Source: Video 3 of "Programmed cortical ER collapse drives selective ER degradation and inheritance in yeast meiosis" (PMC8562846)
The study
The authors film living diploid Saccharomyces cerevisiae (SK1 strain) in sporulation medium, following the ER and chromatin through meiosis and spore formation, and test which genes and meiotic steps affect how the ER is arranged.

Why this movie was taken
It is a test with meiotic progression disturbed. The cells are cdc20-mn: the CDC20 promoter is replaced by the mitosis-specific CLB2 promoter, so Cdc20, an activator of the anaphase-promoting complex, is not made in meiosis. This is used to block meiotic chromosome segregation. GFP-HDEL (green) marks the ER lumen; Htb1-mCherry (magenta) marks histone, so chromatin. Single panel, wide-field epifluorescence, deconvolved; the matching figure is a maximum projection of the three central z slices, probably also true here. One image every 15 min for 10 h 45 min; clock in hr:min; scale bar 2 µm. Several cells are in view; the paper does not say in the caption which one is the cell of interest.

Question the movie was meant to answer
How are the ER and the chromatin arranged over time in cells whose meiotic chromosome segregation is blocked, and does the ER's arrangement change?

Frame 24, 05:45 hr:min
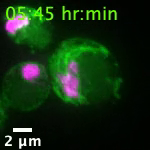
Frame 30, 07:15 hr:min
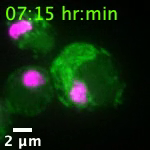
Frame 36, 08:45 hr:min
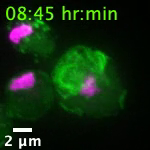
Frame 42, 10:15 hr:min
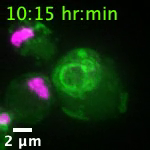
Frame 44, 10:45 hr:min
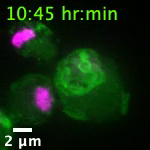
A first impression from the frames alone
Two cortical ER pieces survive the withdrawal and stay in place. Frames: the far-cortex piece is irregular and forked around 05:45 to 06:15, then a short flat bar by 09:00, at nearly the same place to the end. A second strand on the cortex below the ER body remains from about 08:45. The rest of that cortex clears. Inference: these pieces are more strongly tethered or already cut off from the network. Leaving ER behind could exclude it from spores. The summary notes similar persistence in a control cell of Video 20, so it need not result from the block.

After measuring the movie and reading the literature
Two ER patches stay at the cell edge
When most of the endoplasmic reticulum pulls inward in this one blocked meiotic yeast cell, two small patches stay at the cell edge to the end of the film; the paper already describes such retained ER islands, held by tethers and left out of spores.

What cannot be tested comes first. This movie labels no tether and no spore membrane and has no bleaching, so the hold on these pieces, their continuity with the rest of the ER and their exclusion from a spore are inferred.

During yeast meiosis most ER lining the cell edge lets go and gathers in the middle. In this one cell, blocked for chromosome segregation, two pieces stayed. On the far edge a forked patch (05:45-06:45) becomes a flat bar 1.8-2.8 µm long, single by 08:15 and present to 10:45. Under the main ER body a second strand can be separated from 08:45 on. The view drifts by about a micrometre. Against the upper-left neighbour's chromatin the bar keeps its place within about 0.4 µm; the lower-left neighbour is a less steady reference and gives a net shift of about 0.4 µm. Mean brightness of the bar is 54-62 over the last nine frames. The aligned average shows clear cortex between the pieces.

'Two' needs correcting. A third streak at upper right also looked separate from about 06:15 and was last clear at about 08:30; it then faded, merged or left the imaged slices. So two of three pieces remained.

The block is not needed. The DMSO control keeps a cortical arc for about five hours, and the wild-type cell has cortical patches, though spores crowd them. The lumen channel of Video 11 is too noisy to score, giving two of three lumen movies. Ist2 or Tcb3 clusters persist in three of three tether movies and disappear from the old cortex as spores mature.

The source paper reports this as a main result. It names retained islands, shows overlap with Tcb3, small islands in most wild-type cells, more cells without islands when four tethers are removed, exclusion from gametes, and loss at vacuole lysis. Most quadruple-mutant cells still keep islands, so these tethers are not the whole hold. In the same blocked mutant, Ist2 clusters in three plotted cells that sporulate and not in three that do not. The printed figure of this very cell shows the far piece, and a faint lower strand, unmarked.

The reader's tethering and exclusion ideas therefore match published findings, without being shown in this cell. 'Already cut off' stays open: a strand reaches towards the far piece around 07:30-08:00, no clear bridge follows, but diffuse green hides thin tubules, and the authors' 3D views show links between islands.

What is left as new is one cell's details: an island changing shape and a third piece lost. Interest is low.

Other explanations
1. Pieces still joined to the ER body or each other by thin tubules outside the three slices; compatible with tethering. For: strand in frames 31-33, network reported in the paper. Against: no clear bridge after frame 34, a weak test. About 0.4 that some link persists.
2. Projection: wider cortical sheets cut by three slices set the apparent number and size. For: could explain loss of the third piece. Against: does not explain clearing around two persistent pieces. About 0.15 as a contributor.
3. Retention by something other than Ist2/Tcb1-3. For: most quadruple-mutant cells still have islands. Cannot be tested here. About 0.2 as main holder in these pieces.
4. Debris, wall signal or display artefact. Against: the far piece forms from visible cortical ER and lies inside the cell outline. About 0.03.
5. Caused by the cdc20 block. Against: seen with DMSO and WT. About 0.03.
Rivals 1, 2 and 3 are not exclusive of the main explanation or each other.

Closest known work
PMC8562846 (source; the only paper opened): same phenomenon, named and tested genetically. What differs: these two pieces in this cdc20-mn cell are not pointed out or followed in time. Leads not opened: PMC6711709 (abstract seen; nuclear material sequestered from gametes and eliminated); PMC3392263 (abstract; Ist2 recruits ER to the plasma membrane, not meiosis).

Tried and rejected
Circle fit and angular kymograph were unreliable: radius jumps between 39 and 46 px and clock text contaminates early frames. Lower-strand box before frame 36 mixes with the main body and was not used. Gap-bridge test inconclusive. V11 lumen channel too noisy to score, so my earlier count of 5 of 5 was too broad. V1 after about 12:30 not used, since cortical spots there may lie inside spores.

